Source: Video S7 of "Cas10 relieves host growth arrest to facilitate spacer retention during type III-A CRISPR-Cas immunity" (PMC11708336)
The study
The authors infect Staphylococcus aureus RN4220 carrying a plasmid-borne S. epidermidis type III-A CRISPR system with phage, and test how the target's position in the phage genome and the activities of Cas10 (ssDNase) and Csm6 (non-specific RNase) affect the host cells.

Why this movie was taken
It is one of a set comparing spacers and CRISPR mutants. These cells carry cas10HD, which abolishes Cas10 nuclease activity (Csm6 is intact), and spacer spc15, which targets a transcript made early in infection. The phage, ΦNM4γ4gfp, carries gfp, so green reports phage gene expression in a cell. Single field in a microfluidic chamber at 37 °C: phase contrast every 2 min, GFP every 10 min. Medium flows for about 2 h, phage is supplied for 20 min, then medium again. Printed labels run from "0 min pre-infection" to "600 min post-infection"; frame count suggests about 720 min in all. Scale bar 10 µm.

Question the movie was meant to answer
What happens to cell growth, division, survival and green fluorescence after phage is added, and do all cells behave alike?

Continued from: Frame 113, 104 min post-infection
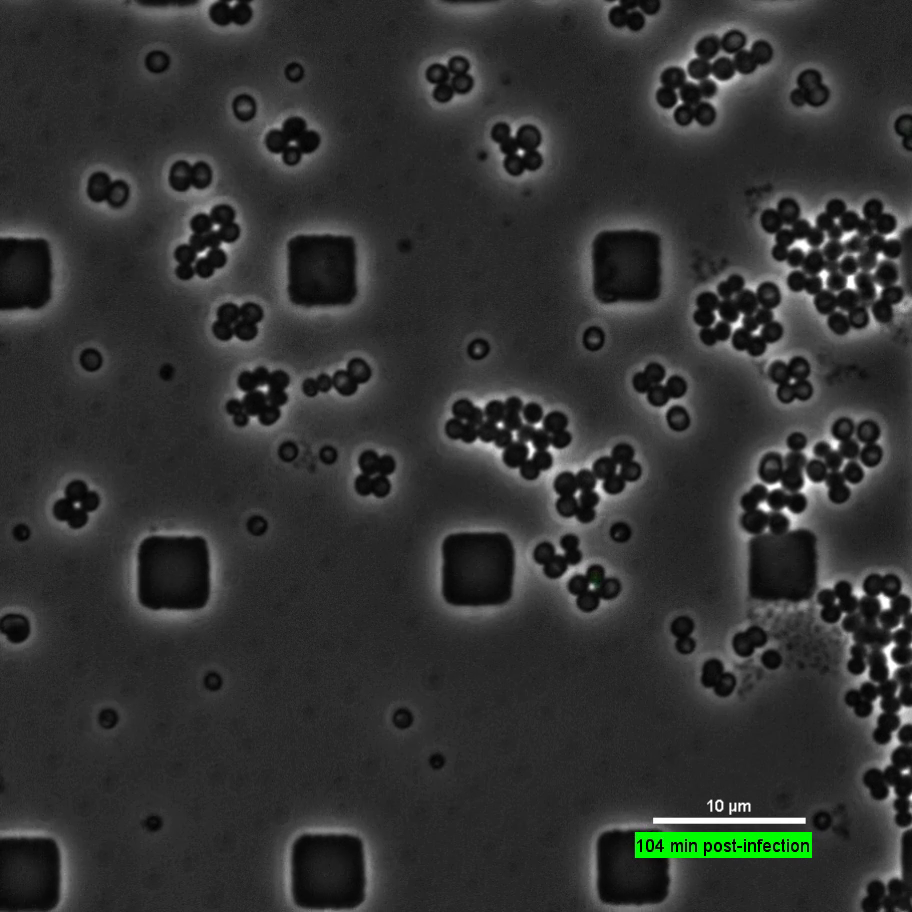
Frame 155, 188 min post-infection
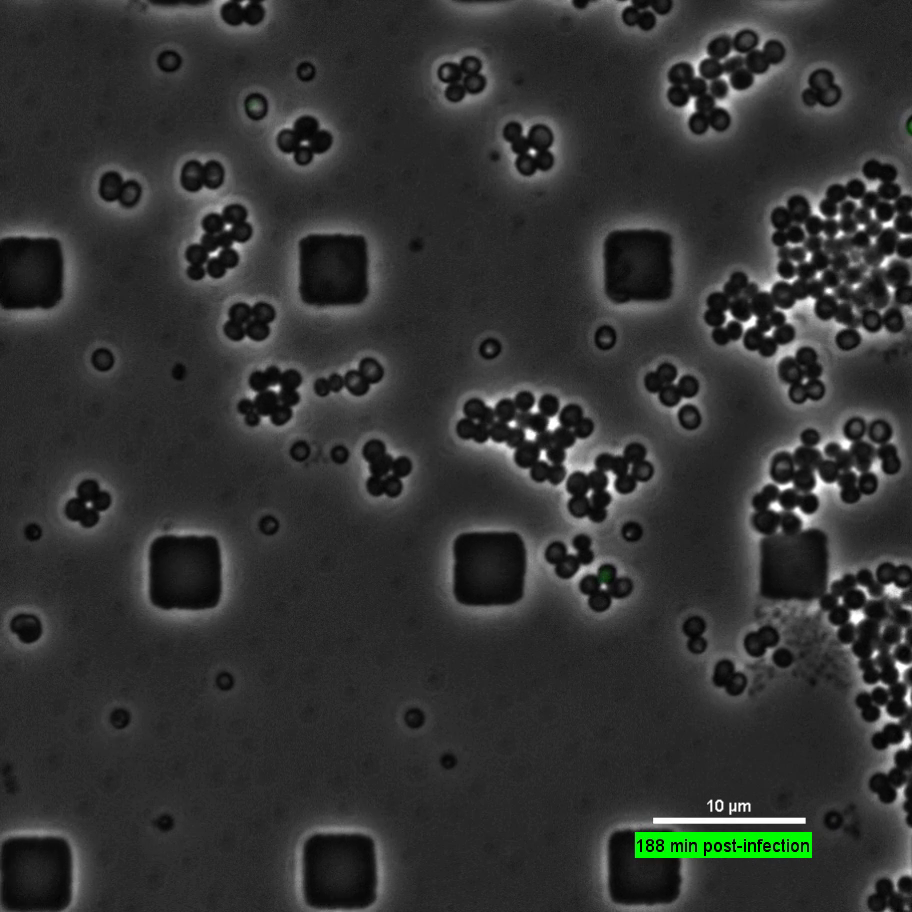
Most cells remain arrested, but a minority have resumed or continued dividing. Many isolated doublets and four-cell groups keep the same members for another 84 minutes, while the large colony at the right wall adds cells and merges with its neighbour. A four-cell group left of the central pillar also gains at least one cell. The dividing cells may have escaped infection, or weakened Csm6 signalling may have let them recover; the movie cannot tell which. Paler cells inside the big colony probably reflect crowding or stacking, since no clear lysis is visible.

Three cells now express phage GFP, and none has lysed. The one beside the central pillar keeps roughly the same brightness it reached by about 110 min, so its phage probably persists with expression restrained, though stable GFP could outlast its transcript. The cell at the right edge, barely detectable at 100 min, has risen steadily and is now the brightest of the three, so restraint differs between cells. A previously undivided single coccus in the upper left turned positive at about 124 min and has brightened slowly. This coccus can still make protein, so failure to divide did not mean it was dead.

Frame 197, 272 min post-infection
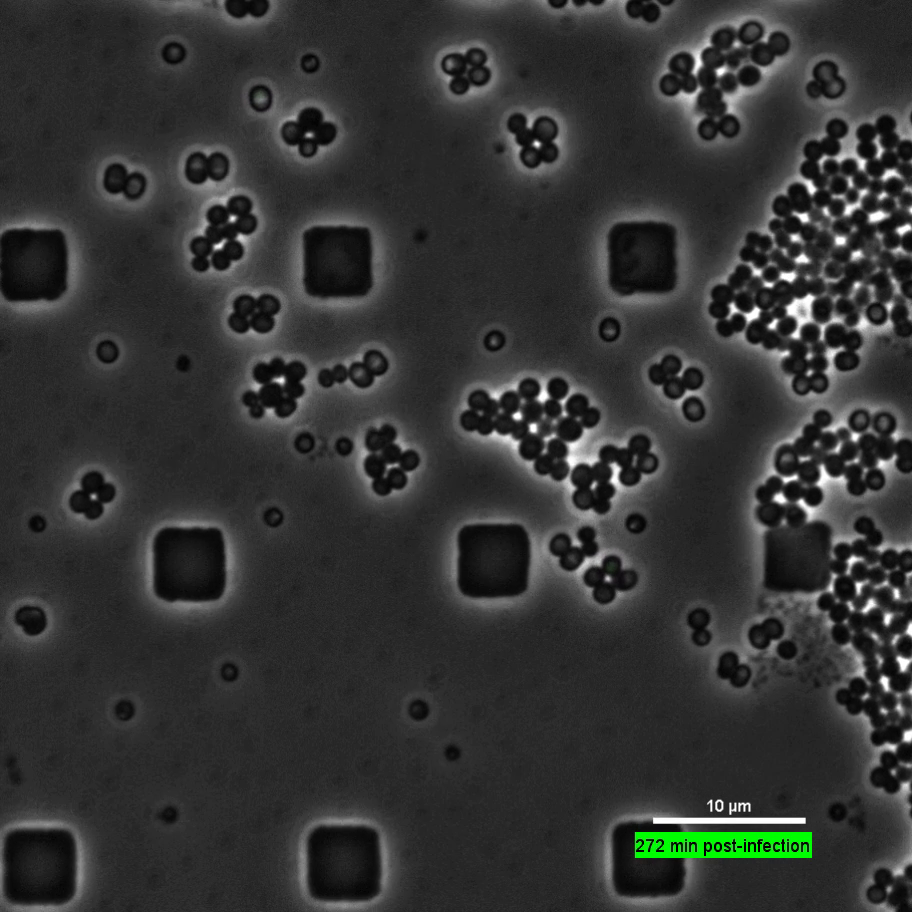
The population is separating further into a proliferating minority and an arrested majority. The large right-hand colony keeps dividing and pushing outward, absorbing the small cluster and the four-cell group beside it. Its spread exposes interior cells as intact, supporting stacking rather than lysis as the cause of their earlier pallor. The six-cell group left of the central pillar gains about two cells, and the wall colony also extends, but most isolated doublets and foursomes keep the same members for another 84 minutes, roughly one and a half normal cycles.

Such patchiness suggests different infection histories: growing lineages probably escaped phage or recovered, while arrested cells may retain phage DNA whose transcripts keep triggering Csm6, since cas10HD cannot cut it. The movie does not distinguish these.

Phage expression is now declining in the cells that showed it. GFP in the coccus beside the central pillar falls steadily to about a third of its level at 188 min, and the upper-left single coccus dims to about half. Neither cell divides, so dilution by growth does not explain the fall; they probably make less new GFP than they lose, with some bleaching possible. Both remain intact, so I see no progression to a productive burst. The bright cell at the right edge has drifted out of view, so its fate is unknown.

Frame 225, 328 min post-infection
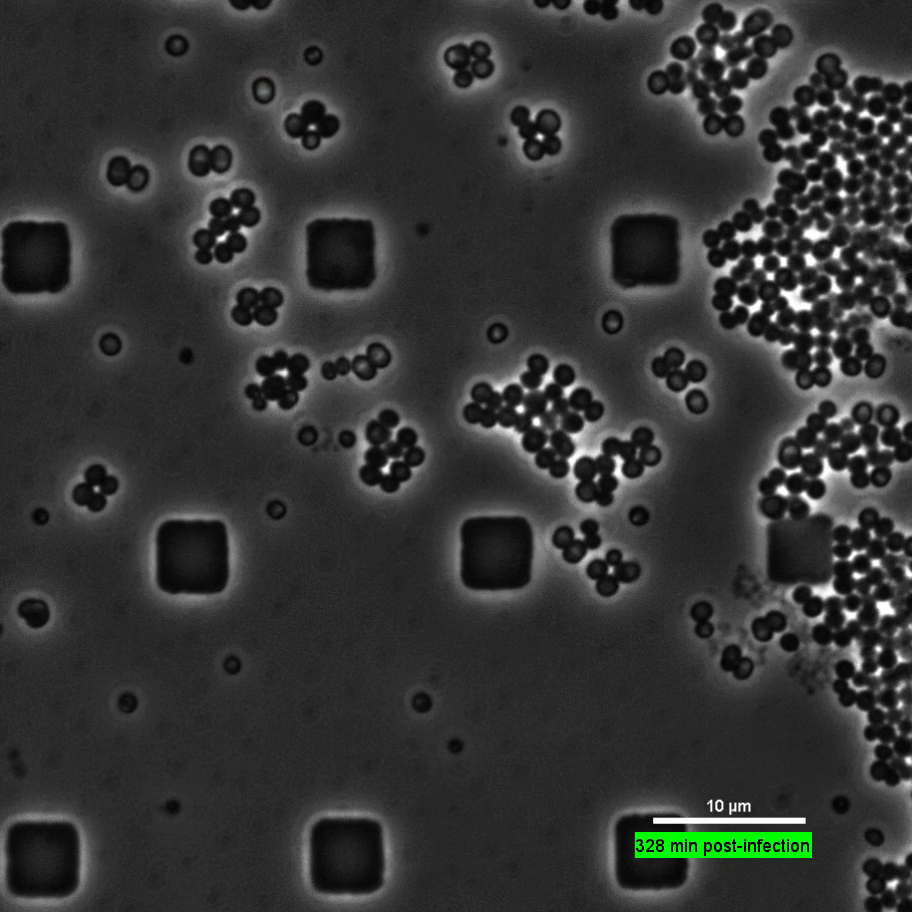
A phage-expressing cell dies in this interval. The GFP-positive coccus beside the central pillar turns abruptly phase-pale at about 288–290 min, shrinks by about 302 min, and its remaining GFP fades; a small remnant stays attached. It had probably lost its envelope integrity and cytoplasm, by phage lysis or by collapse after long arrest. Its three sisters keep their outlines and stay dark, so nothing suggests that phage from it infected them. The undivided upper-left coccus also fades, to a trace by 328 min, but remains whole, so loss of GFP does not by itself mean death.

Growth stays confined to particular lineages, so the arrest is set cell by cell and not by the chamber. The large right-hand colony keeps dividing and pushes upward until it meets a previously separate trio, while the wall colony below adds cells around its pillar. Between these two, the cluster just above that pillar keeps nearly the same members, including several enlarged, pale-centred cells. Because it shares their medium, starvation or poor flow is an unlikely cause; persistent phage DNA that keeps re-triggering Csm6 remains the better guess. The upper colony and the group left of the central pillar gain only a few cells, and most isolated doublets and foursomes gain none over 56 minutes.

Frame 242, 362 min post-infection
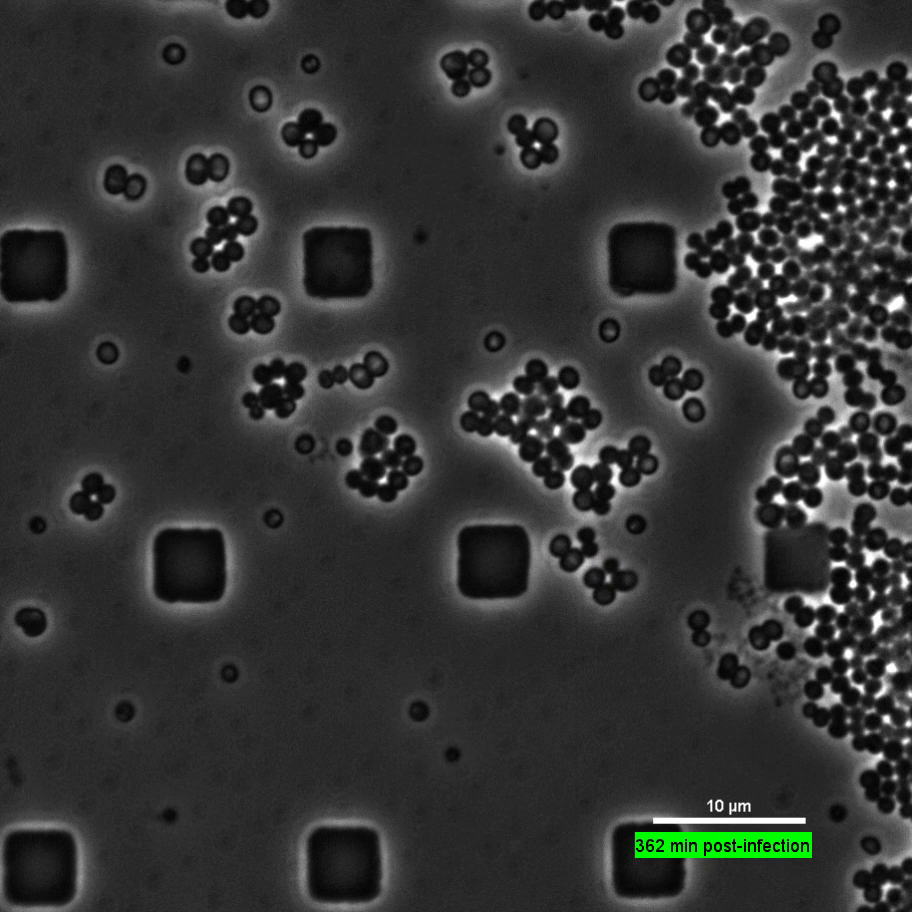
The growing lineages keep proliferating while the arrested cells still do not divide, so the two states persist, although 34 min is only about half a normal cycle. The large right-hand colony pushes outward on several sides. It presses in beside the upper colony, reaches close to the pillar on its left and nearly closes the gap to the slow cluster below, while the wall colony adds cells and advances about 2 µm toward the debris. The group left of the central pillar probably gains one or two cells. The isolated doublets and foursomes keep the same members.

Continued division fits lineages that escaped infection or shed Csm6 signalling, whereas persistent phage DNA could keep re-triggering RNA cleavage in the others. The slow cluster keeps its enlarged, pale-centred cells, which may have grown without finishing division. The remnant of the collapsed GFP-positive coccus stays small beside its intact sisters, and the last trace of GFP in the upper-left coccus is gone by about 342 min. I see no further lysis, so there is no sign of a phage burst spreading into the growing cells. A new doublet beyond the colony's top edge was probably displaced or carried there.

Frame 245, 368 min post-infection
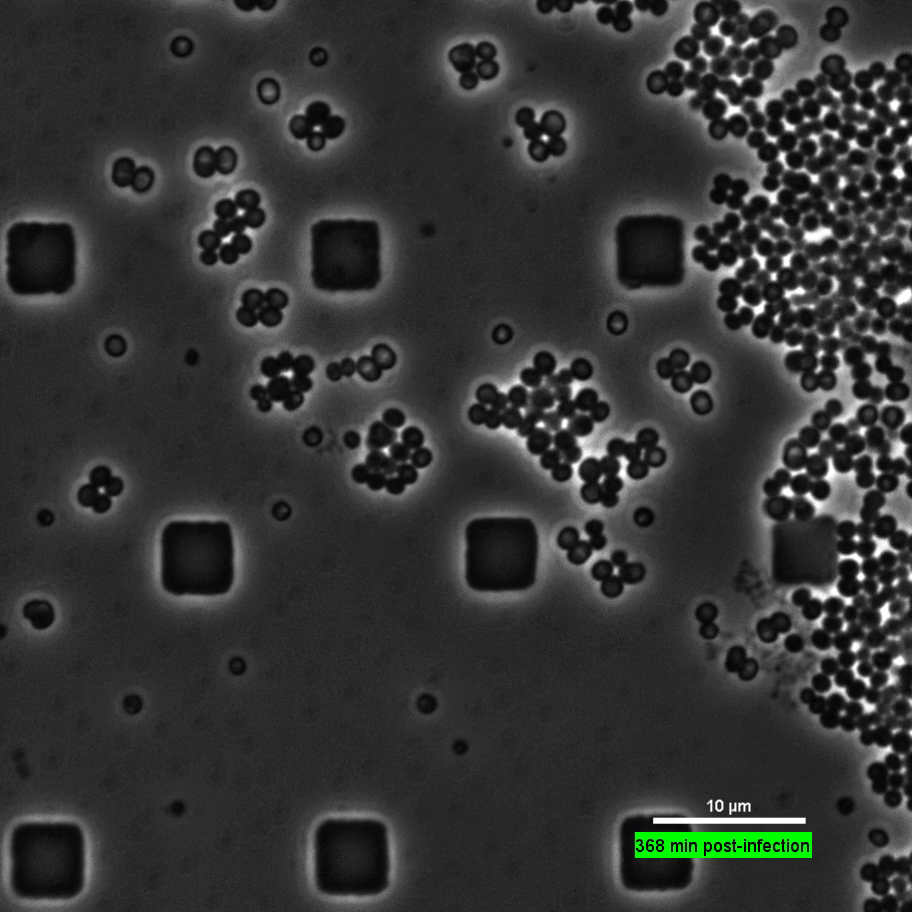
The large right-hand colony is still expanding, and it releases that growth unevenly, through local slips at its margin. A small group of about four cells at the colony edge, above and right of the upper right pillar, moves roughly 1 µm outward and turns, with most of the move in the first two minutes. The neighbouring tip that faces the pillar holds its place. Such a jump is too fast to be enlargement of those cells alone. Probably pressure from dividing cells behind them built up until an attachment between cells gave way, though flow could have helped. The wall colony's edge also creeps slightly outward.

The isolated doublets, foursomes and slow cluster keep the same members, but six minutes is too short a fraction of a cycle of roughly an hour to add evidence about arrest. No new lysis or GFP is evident, so nothing here changes the reading of a growing minority beside non-dividing cells.

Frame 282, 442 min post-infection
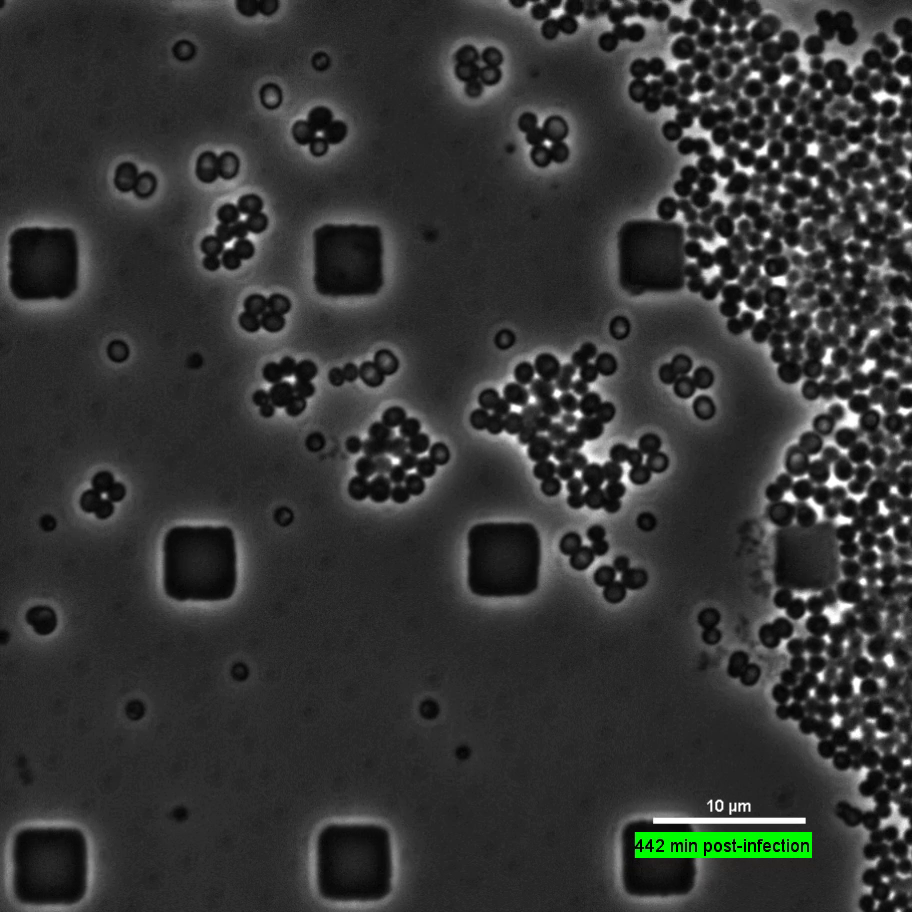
Proliferation is still driven by a minority of lineages, but over a little more than one normal cycle it has become less confined to the large right-hand colony. That colony has advanced roughly 4–5 µm on its open side, fused with the upper colony by about 404 min, reached the upper right pillar around 430 min and begun to spread along it. The two-lobed cluster above the central pillar fills in as it gains cells, and the group to its left adds several more. These lineages are making protein and wall, so they probably escaped infection or no longer sustain strong Csm6 activity.

Arrest is mostly stable, but not always final. In a long-static foursome near the top, a coccus that had been enlarged and pale for hours turned dark again and appears to have become two, which may be late recovery or delayed septum completion. Most isolated doublets and foursomes gain nothing, and the slow cluster keeps its enlarged, pale cells even as dividers surround it, which again argues against starvation. No new lysis or GFP is evident, so I see no sign of phage spreading through the growing cells.

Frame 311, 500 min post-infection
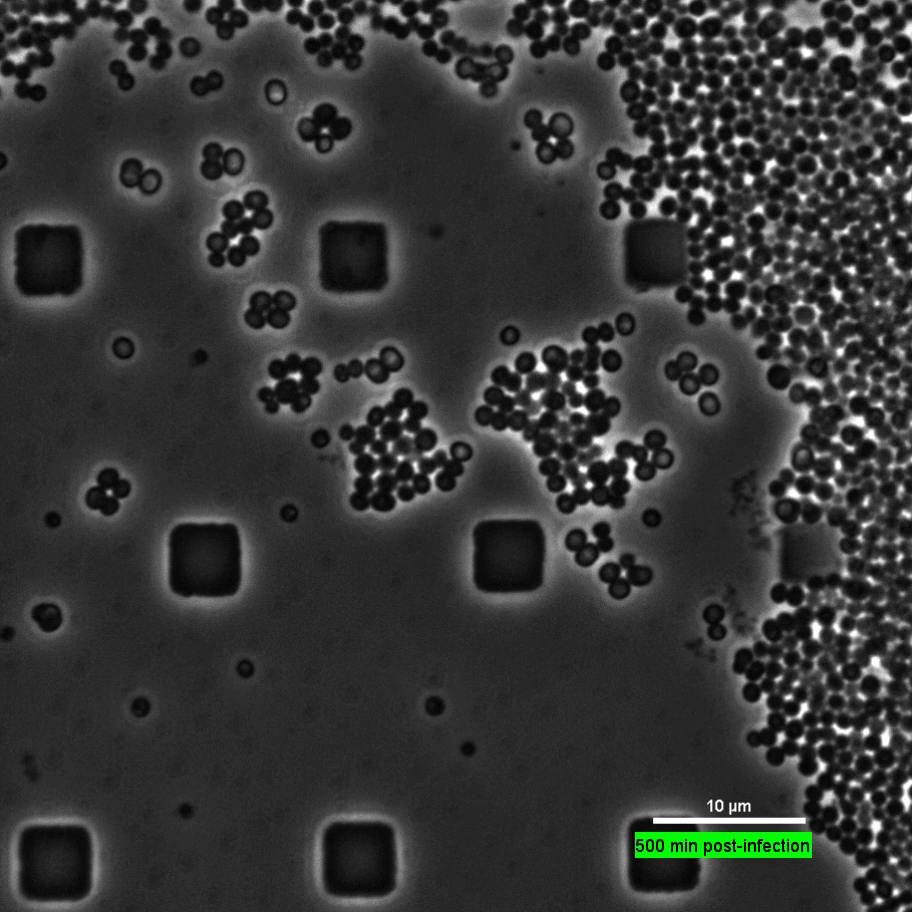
Colonies of dividing cells are taking over the chamber, including lineages from outside the view. Between about 470 and 500 min a front of small, phase-dark cocci enters along the upper edge and reaches a largely static group there. It is probably pushed in by growth beyond the field, so these arrivals do not mean local cells have woken. The large right-hand colony wraps further around the upper right pillar, while the wall colony spreads about 3–4 µm into open space and takes in a static doublet. The group left of the central pillar also gains cells.

Arrest remains leaky: in an upper-left doublet unchanged for hours, one cell has split by about 490 min, making a trio. It may have regained enough RNA and protein synthesis as Csm6 signalling fell, or completed an old septum. Most other isolated groups gain nothing and stay intact, including enlarged, pale cells. No GFP or clear lysis is evident, though crowding could hide isolated deaths.

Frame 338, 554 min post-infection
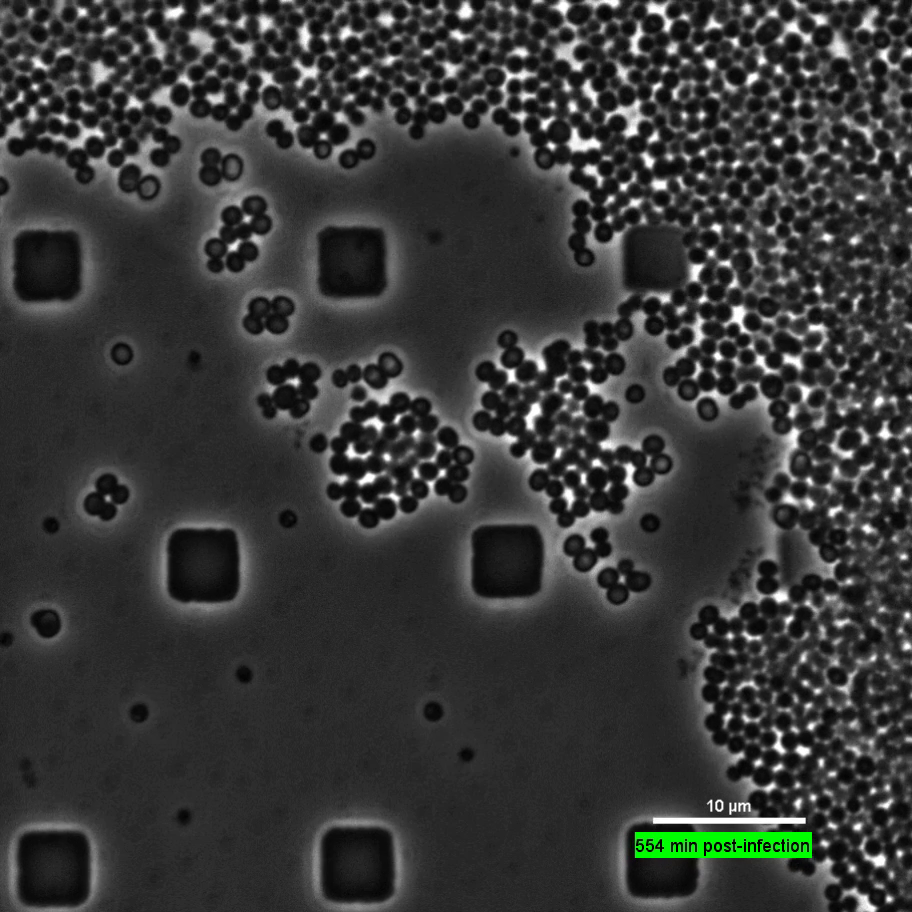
Growing lineages are overrunning the arrested cells, so the population recovers mainly by replacement and not by general reawakening. The front along the upper edge advances roughly 4–5 µm, surrounding a pale single coccus and a long-static foursome, and reaching an unchanged doublet. That pale coccus is the one that expressed GFP hours earlier; it is still whole but has never divided. The large right-hand colony creeps around the upper right pillar, then surges into a static five-cell group between about 536 and 544 min and links with the two-lobed cluster. That abrupt step was probably a pressure-driven slip. The group left of that cluster gains about ten cells and rounds up, so local division continues as well.

Most isolated singles and foursomes still add no cells over about one normal cycle, and the new upper-left trio stays a trio. Sustained or re-triggered Csm6 activity could hold them there, although lasting damage is also possible. Contact with dividers has not visibly woken arrested cells, but absorbed ones are becoming hard to follow. I see no GFP or clear lysis, hence no sign of phage spreading.

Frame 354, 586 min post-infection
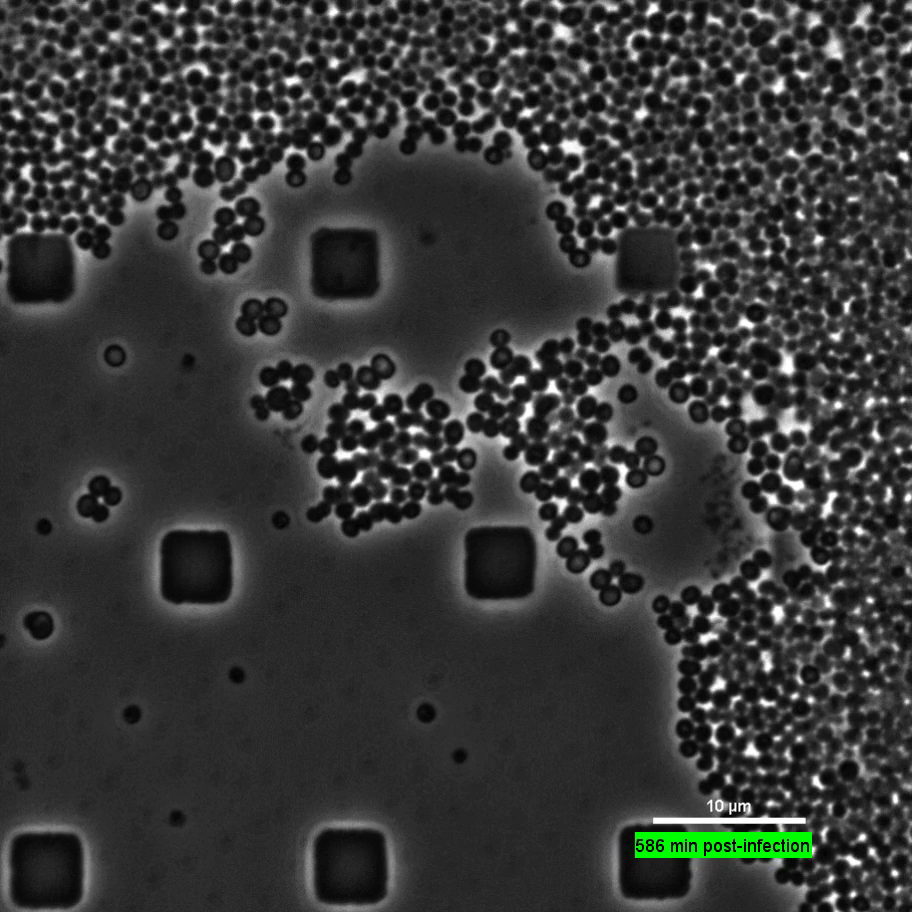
Growing lineages continue to replace the arrested population, and their descendants flow around non-dividing cells without waking them. The front along the upper edge advances about 4–5 µm on its left side, touching the upper-left pillar by about 570 min, but only 1–2 µm farther along. It overtakes the pale-celled groups in its path, yet a pale coccus from each is still recognisable at nearly the same place, so these cells probably adhere to the chamber and growth pressure pushes the dividers past them.

Division also continues locally: the rounded group left of the two-lobed cluster gains cells, broadens and nearly joins its neighbour, while the large right-hand colony thickens its bridge beneath the upper right pillar. The foursomes and scattered singles ahead of the fronts still add none, consistent with sustained Csm6 signalling or lasting damage; some singles were already inactive before phage. I see no GFP or clear lysis, so the dividers still show no sign of phage spread.

